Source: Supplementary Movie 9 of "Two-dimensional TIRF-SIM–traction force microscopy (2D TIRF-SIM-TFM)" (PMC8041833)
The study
The authors combine a fast super-resolution microscopy (TIRF-SIM) with traction force microscopy, in which cells pull on a soft gel coated with fluorescent beads and bead shifts report gel deformation. They compare it with conventional wide-field (WF) imaging in several cell types.

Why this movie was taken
It follows the gel under a primary Atlantic salmon keratocyte (skin epithelial cell) migrating on a 10 kPa silicone gel carrying 40 nm red beads. These are computed maps; the cell and beads are not displayed. Left: TIRF-SIM; right: WF, formed by averaging the same raw frames. Colour gives the derivative over time of the lateral displacement (0 to 60 nm, dark blue to yellow); black arrows are the overlaid vector map. Analysis window 32 pixels (960 nm). Acquired at 2.5 frames per second; printed clock 0.4 to 24.0 s. Acquisition paused for 5 s after 30 frames, which the clock seems not to count. A derivative needs a pair of frames, so an end frame may lack values. White scale bar 10 µm.

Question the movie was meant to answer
How, if at all, does gel displacement change between successive frames during migration, and how do the two imaging modes compare?

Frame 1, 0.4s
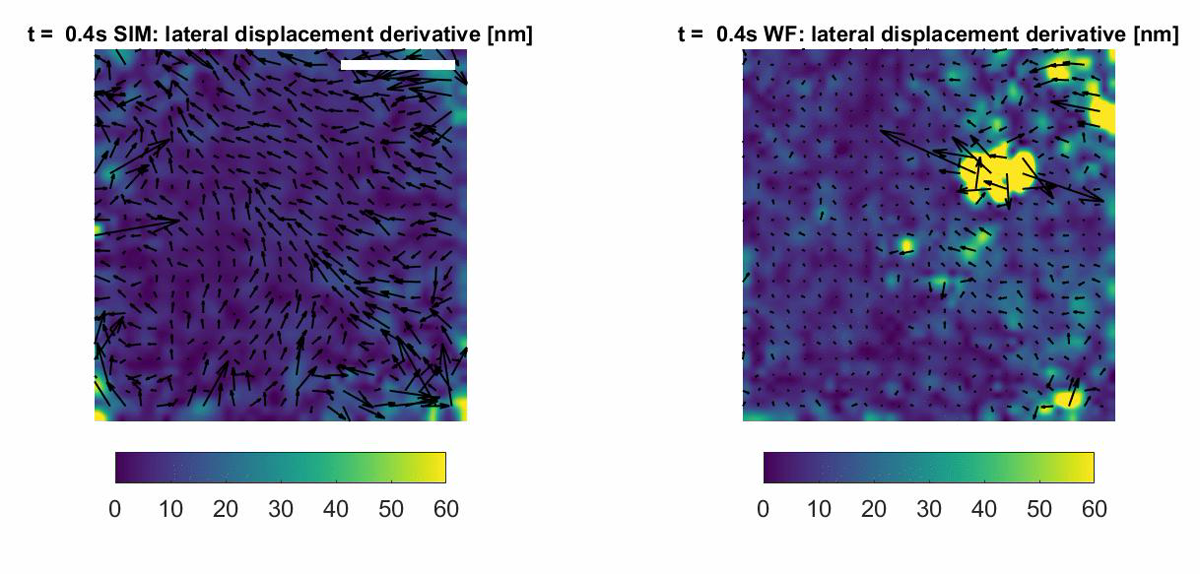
A fish keratocyte glides by polymerising actin at the front of a broad lamellipodium while integrin adhesions couple that network to the substrate and myosin II contracts it. In other keratocyte studies, the strongest tractions sit at the lateral rear edges and the front pulls weakly [PMC6396918]. Here the silicone gel acts as an elastic spring and its beads report the strain. The derivative map shows only how much that strain changes since the frame before: a strong but steady pull beneath a resting cell would read near zero, while slippage, new grip or forward travel of the traction pattern reads above it.

The cell is hidden here, but the companion membrane recording (Supplementary Movie 7) shows a fan whose leading edge faces the upper field, with one wing at the left margin and the other at lower right. In SIM most gel moves by less than about 15 nm, yet the arrows near both wings point inward. Companion bead motion, with the gel-wide shift removed, gives about 6–7 nm of inward motion at each flank, so this is probably genuine contractile loading. WF reports a patch about 6 µm wide exceeding 60 nm with conflicting arrows. It lies on free gel just ahead of the leading edge, where no adhesion can pull, and SIM lacks it, so it is probably mistracking.

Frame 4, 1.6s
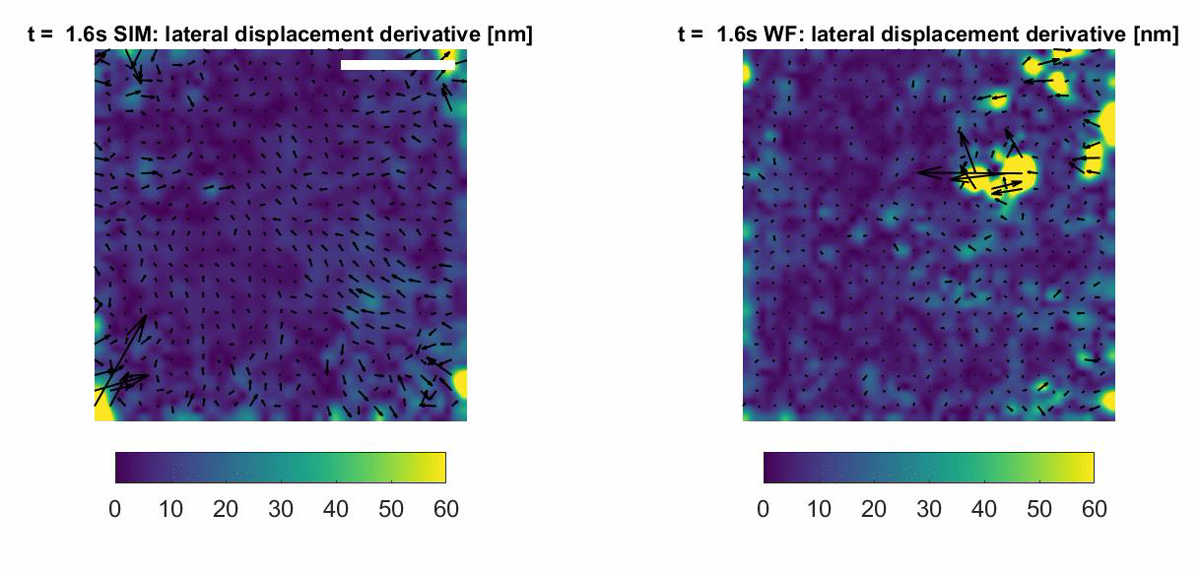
The keratocyte keeps drawing the gel in from both wings over these 1.2 s, in steps too small to stand out in single maps. It glides at roughly 0.12 µm/s in the companion membrane recording, similar to keratocytes in other work [PMC3086868], so it advances only about 0.15 µm here. That is enough to carry a steep deformation pattern forward and change the local strain by several nanometres per frame.

SIM mostly stays below about 20 nm. Its vectors swing together toward one side at 0.8 s, then largely reverse by 1.2 s. A shift of about 5–7 nm shared by nearly the whole gel suggests drift or vibration, because myosin forces should balance beneath the cell. With that shift removed, companion bead motion runs inward at every step, about 5–7 nm at the left wing and 3–4 nm at the right. At 1.6 s the gel behind the right wing also moves outward by about 7 nm, perhaps the start of unloading at the cell's trailing corner.

The WF patch stays put while its arrows reorient every frame, which supports mistracking.

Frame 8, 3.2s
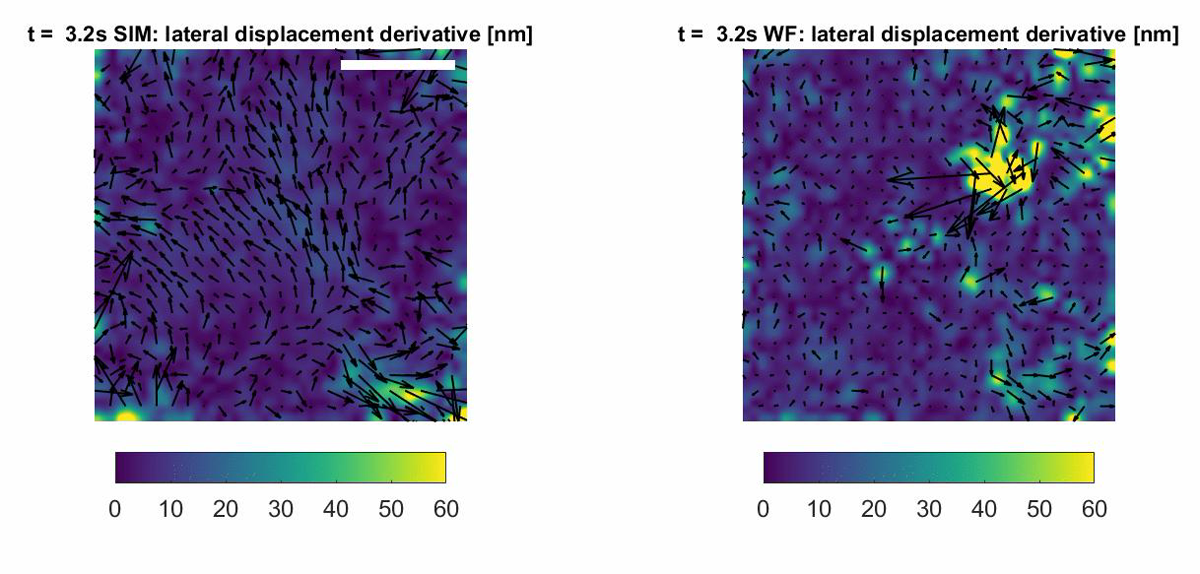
The keratocyte releases the gel behind the trailing corner of its right wing, the first clear local event. In the companion bead motion, with the gel-wide shift removed, this gel moves outward in every frame from 2.0 to 3.2 s, by about 12–20 nm per step and some 60–80 nm in total. The same recording shows the wing's rear tip pulling in by about 1.2 µm from 1.6 to 3.2 s, several times faster than the cell glides. Old adhesions there have probably slipped or detached, so the strained gel springs back.

The SIM map shows outward vectors at this corner at 2.0, 2.8 and 3.2 s, reaching roughly 40–60 nm in a small patch by 3.2 s, and WF is raised there with similar directions. At 2.4 s an upward shift of the whole gel masks the recoil, which makes it look as if it reverses. That shared part, about 3–6 nm at most steps, is better explained by drift or vibration. Ahead of the corner both flanks keep loading inward by about 3–8 nm per frame.

The WF patch persists with conflicting vectors and still has no SIM counterpart.

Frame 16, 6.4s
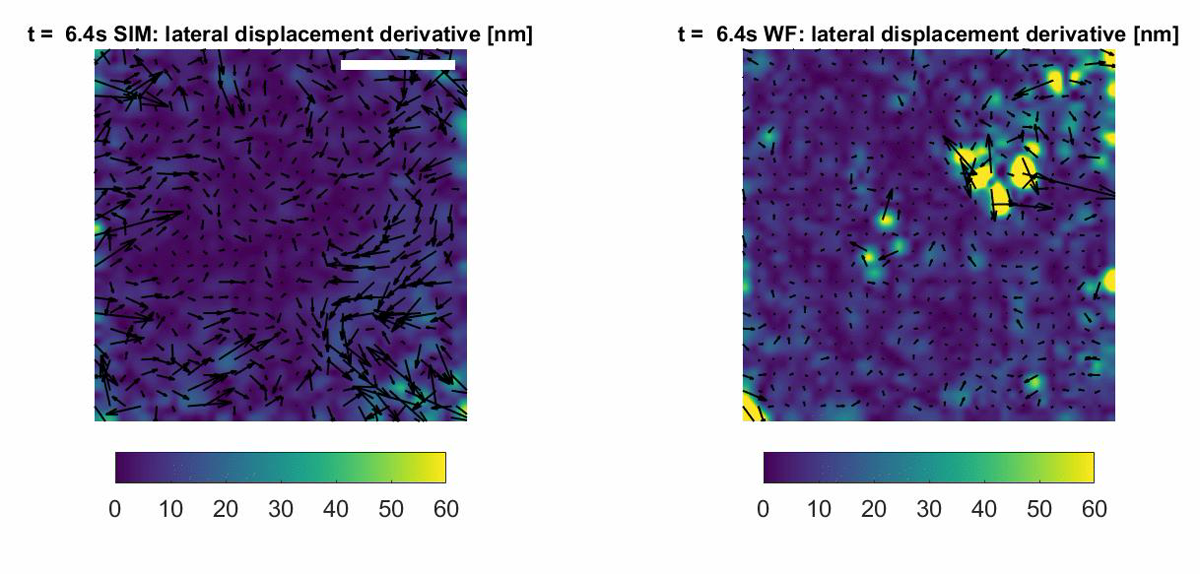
The keratocyte goes on carrying its contractile pattern forward: the gel loads inward at both wings throughout these 3.2 s, while recoil at the trailing right corner slows. In SIM, bands at 3.6 s point inward from the left and right wings together. At 4.4, 6.0 and 6.4 s the right wing shows inward motion that bends to outward motion at the corner behind it, as adhesions pulling ahead and weakening behind should produce.

Companion bead motion, with the gel-wide shift removed, adds up to about 54 nm inward at the left wing and 41 nm at the right. Outward motion behind the right wing runs at about 8–11 nm per frame to 4.4 s, then mostly less, and it does not reverse. The release seen at 3.2 s is therefore kept, as a one-way adhesion failure predicts. Broad rightward motion at 5.2 s and largely leftward motion at 6.0 s are shared shifts, probably vibration, laid over this.

WF gives a clear sign of mistracking: an isolated spot jumps one way at 4.4 s, is quiet at 4.8 s, then jumps back at 5.2 s, with no SIM hotspot. A false bead match, made and then lost, would do this. The larger patch has broken into pieces.

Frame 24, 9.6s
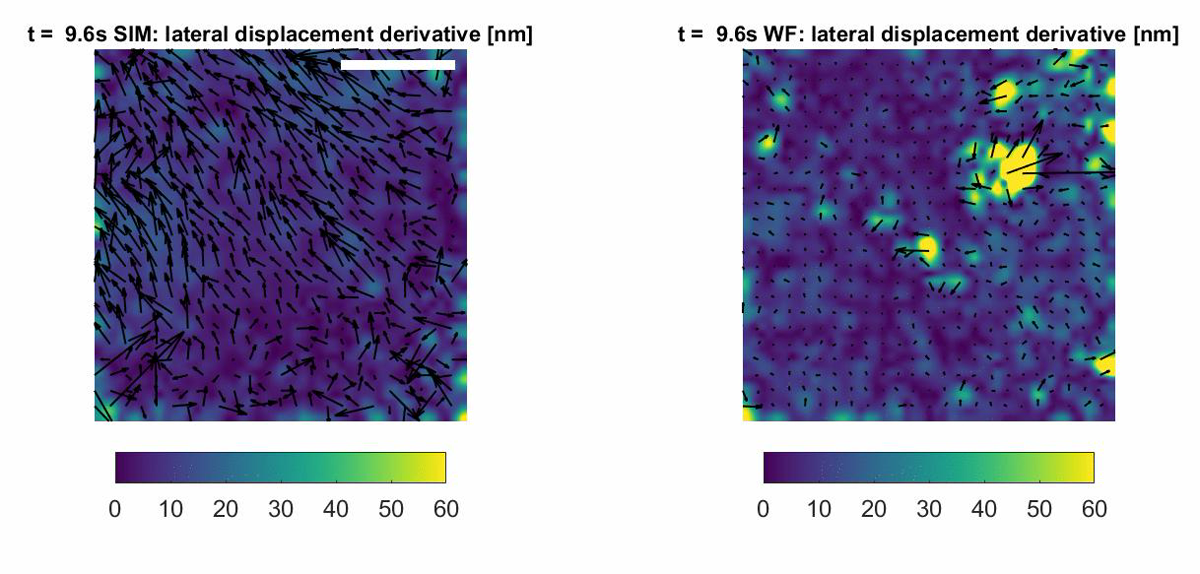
The keratocyte keeps building inward strain at the front of each wing and unloading the gel behind, though whole-gel shifts make its activity seem to jump from side to side. The SIM signal is strongest at the left wing at 7.6 and 9.2 s, when the gel also shifts rightward by about 3 nm; that shift adds to inward pull on the left and cancels it on the right. At 9.6 s the shared shift turns upward and to the left, and the upper field moves together by roughly 10–25 nm.

With the shared part removed, companion bead motion is inward in every frame, about 5–9 nm at the left wing and 3–6 nm at the right. Gel just behind the left wing now moves outward by up to about 6 nm per frame, while recoil behind the right wing has slowed to about 3 nm. A left wing that loads ahead and unloads behind is what a gliding cell should leave. The printed WF background hides this, but the WF bead images carry the same motion when followed over broader areas, so SIM reconstruction error is not the main cause.

The WF patch has regathered with its vectors still unstable, as mistracking would predict.

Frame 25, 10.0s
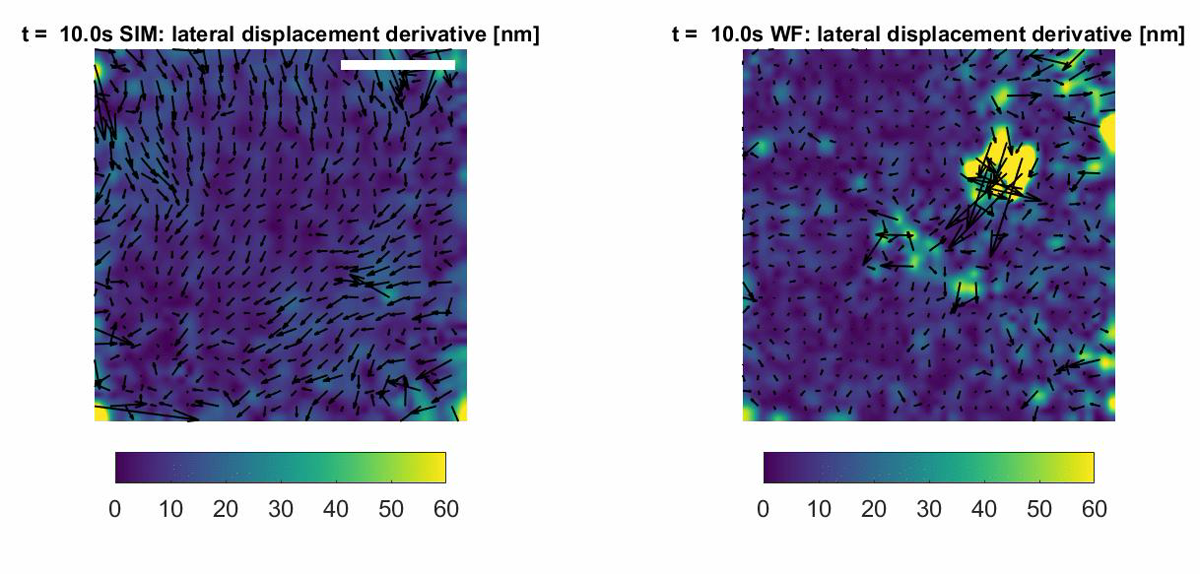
The keratocyte continues its slow pull while the gel as a whole swings back. In SIM, the gel ahead of the cell that had shifted up and to one side at 9.6 s now moves mostly back down, by about 10–20 nm, while the central gel falls largely below 10 nm. Companion bead motion shows a shared displacement of about 3 nm down and to the left, so this reversal is probably vibration rather than a loss of grip.

With that part removed, the gel still moves inward by about 5 nm at the left wing and 4 nm at the right, and outward behind both wings by about 4–7 nm. The right-wing band in SIM, roughly 15–25 nm at its strongest, looks larger because the leftward shift adds to the inward pull there. The same shift hides the opposing motion on the left, so the two sides only appear unbalanced.

The WF patch persists with swung, crossing vectors, while the isolated spot near the centre has largely vanished, again typical of mistracking.

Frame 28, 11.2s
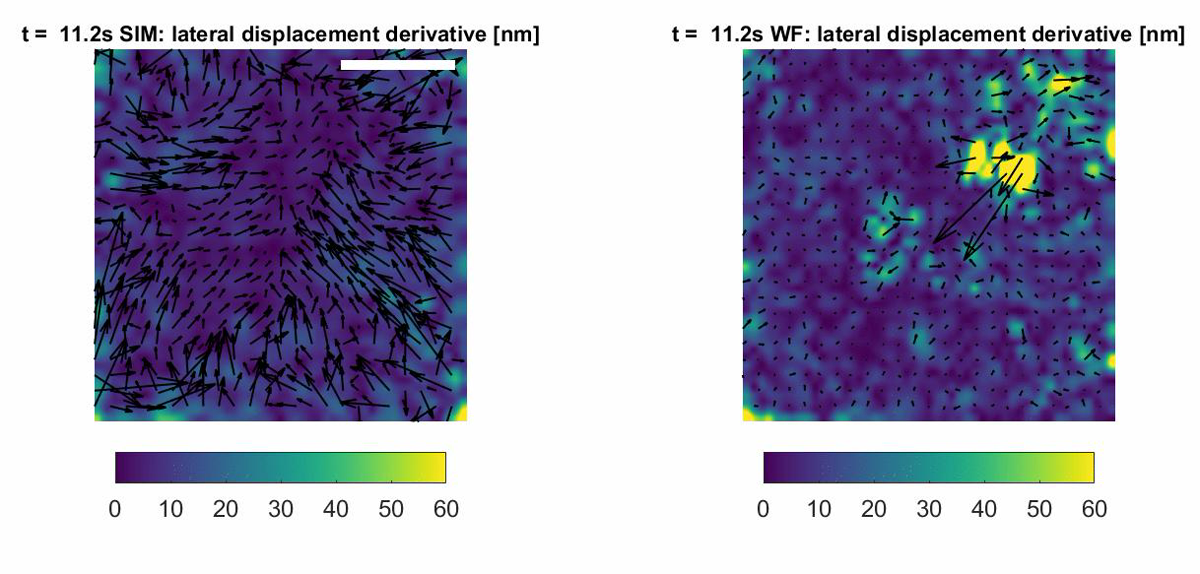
The keratocyte's ordinary loading becomes visible at 11.2 s, when little gel-wide sideways motion covers it. In SIM, broad sideways motion at 10.4 s dies to mostly below 10 nm at 10.8 s. By 11.2 s the gel moves inward from the left and right wings toward a nearly still zone under the front of the cell, as myosin pulling on adhesions on both sides would require.

This is probably not a sudden tightening. Companion bead motion gives about 7 nm inward at the left wing and 5 nm at the right, no more than at 10.4 and 10.8 s, and the long arrows reflect rescaling. The upward vectors along the lower margin fit a small shared shift of about 2 nm. Gel behind both wings meanwhile moves outward by about 3–7 nm per frame, so the cell is advancing its tractions rather than contracting in place. The WF bead images show the same motion, although the printed WF map is too noisy to reveal it.

WF's isolated central spot returns, jumping one way at 10.4 s and back at 10.8 s before fading, which again indicates mistracking.

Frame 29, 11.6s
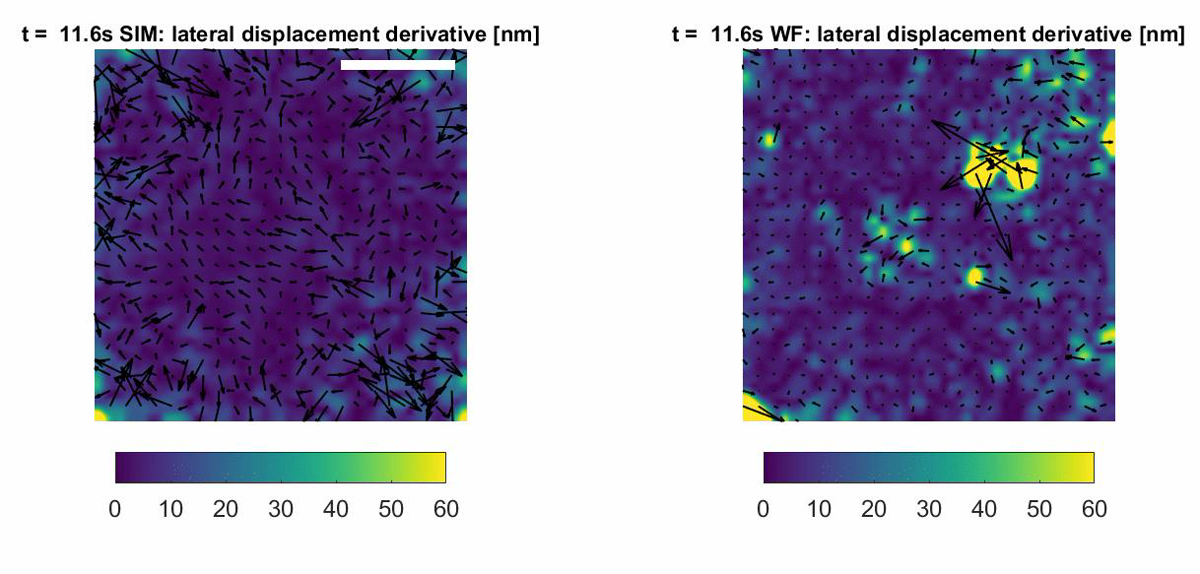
The keratocyte keeps loading the gel at the same slow rate, even though the converging arrows of 11.2 s have faded from the map. SIM now reads mostly below 10 nm, with the central gel edging weakly toward one side and only disordered, stronger vectors at the corners. Companion bead motion, with a shared shift of about 3 nm removed, still runs inward by roughly 6 nm at the left wing and 5 nm at the right, and outward by about 3 nm behind each wing.

The gel does not spring back, because the strain added at 11.2 s belongs to a continuing advance. The companion displacement maps (Supplementary Movie 8) show this as accumulated deformation, about 770 nm at the left wing and 510 nm at the right by now. A few nanometres added per frame are a small increment on a pull that large.

WF keeps its patch, now two lobes with crossing vectors, and an isolated spot jumps again without a SIM counterpart, consistent with mistracking.

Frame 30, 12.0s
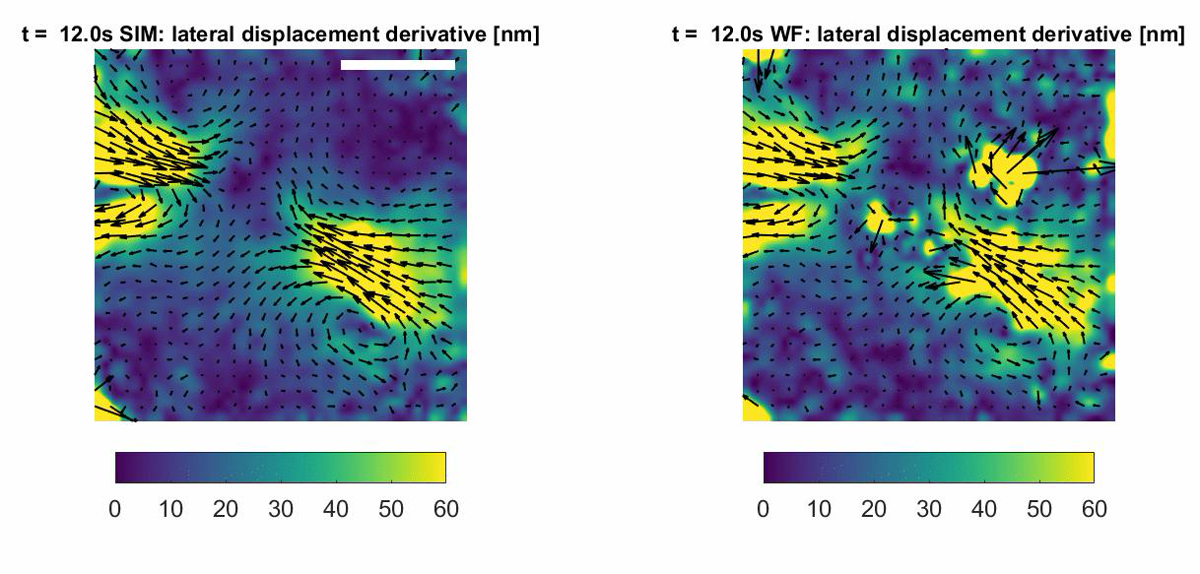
The keratocyte has carried its tractions forward during the uncounted 5 s pause, and this single map sums about 5.4 s of that travel. The gel moves inward by 60 nm or more at both wings, as myosin contraction between flank adhesions would produce. Just behind the left inward lobe the gel moves outward, and a weaker outward swirl lies behind the right lobe. Loading ahead and recoil behind is what a gliding cell should leave, and the companion membrane recording confirms that the leading edge and rear have both moved forward across the pause.

The map saturates at 60 nm. Companion bead motion reaches about 117 nm at the left wing and 94 nm at the right, or about 7–9 nm per 0.4 s, close to the peak rate before the pause. No burst of contraction or sudden release is therefore needed. Peak deformation barely changes at the left wing, from about 775 to 785 nm, but rises at the right from about 510 to 570 nm, so the right flank also pulls somewhat harder.

SIM and WF agree on all three strong lobes, making mistracking unlikely there, though WF's patch ahead of the cell and its small central spots still lack SIM counterparts.

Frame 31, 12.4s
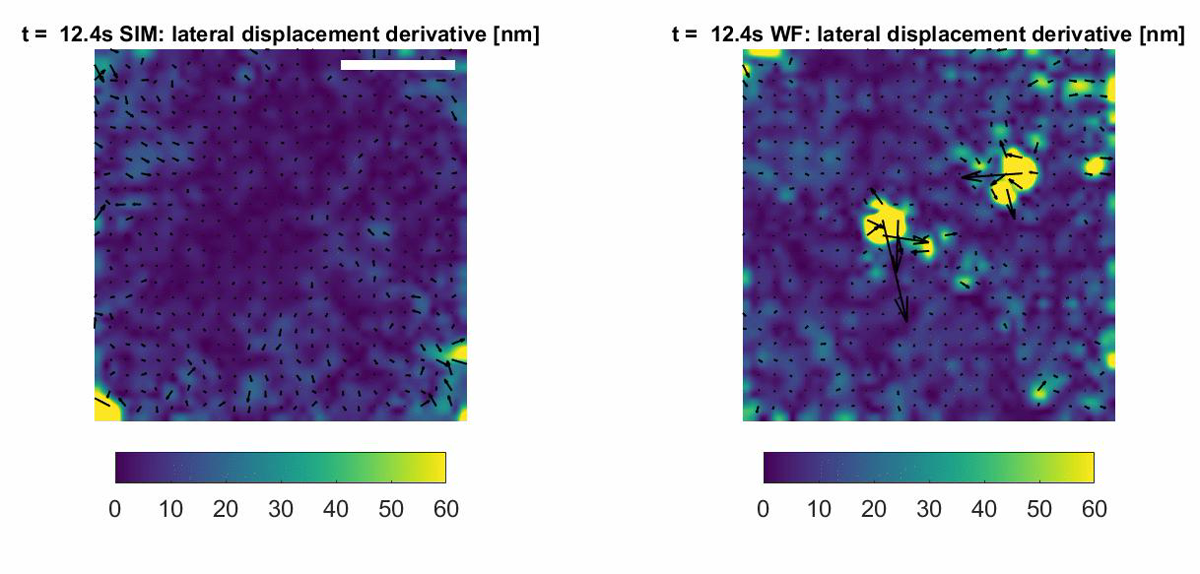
The keratocyte returns to its normal pace of loading now that frames are again 0.4 s apart; the strain gained across the pause is kept and slowly extended. In SIM the strong lobes are gone, leaving most of the gel below about 10 nm. Because the map shows change, this means the deformation stayed, not that traction vanished.

The left wing keeps a faint inward shift of 10–20 nm with a thin outward strip just behind it, a small version of the layout at 12.0 s. Companion bead motion, with a rightward shift of about 4 nm removed, gives roughly 7 nm inward at the left wing and 5 nm at the right. Continued gliding therefore explains this nearly quiet map. Gel behind the right wing hardly moves, and the wing's rear tip has paused in the companion membrane recording, so its adhesions are probably holding for now.

WF's patch ahead of the cell and an enlarged central spot persist with clashing vectors and no SIM counterpart, as mistracking predicts.

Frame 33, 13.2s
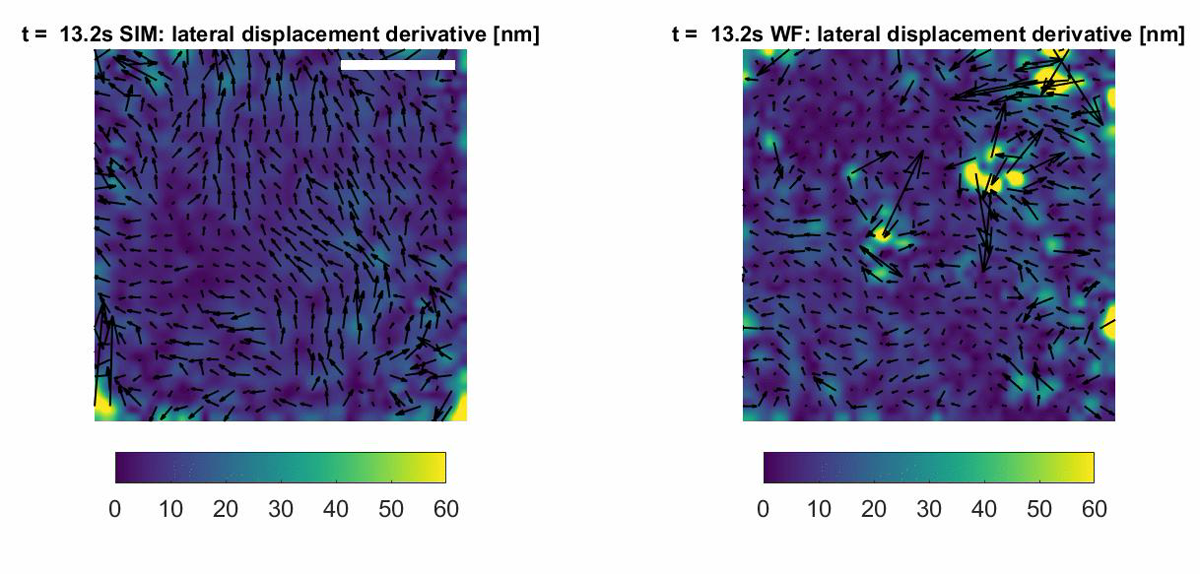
The keratocyte keeps the strain it built up and adds to it slowly beneath a whole-gel shake. In SIM, almost the whole field moves rightward together by about 10–15 nm at 12.8 s. By 13.2 s the gel ahead of the cell and at the right wing moves up and to the left, while that behind the left side moves mainly leftward. Companion bead motion shows the shared shift reversing, about 7 nm one way and then 7 nm back, which points to stage vibration rather than myosin.

With the shake removed, the gel still moves inward by about 5–7 nm per frame at the left wing and 4–5 nm at the right. The left wing therefore does not unload at 13.2 s; the leftward shake merely outweighs its rightward pull. Gel behind the right wing stays almost still, so the trailing adhesions there still hold while the flanks are loaded.

WF's central spot flips from downward to upward and then shrinks, while a spot near the far margin reverses sideways. Neither has a SIM counterpart, so both are probably mistracking.

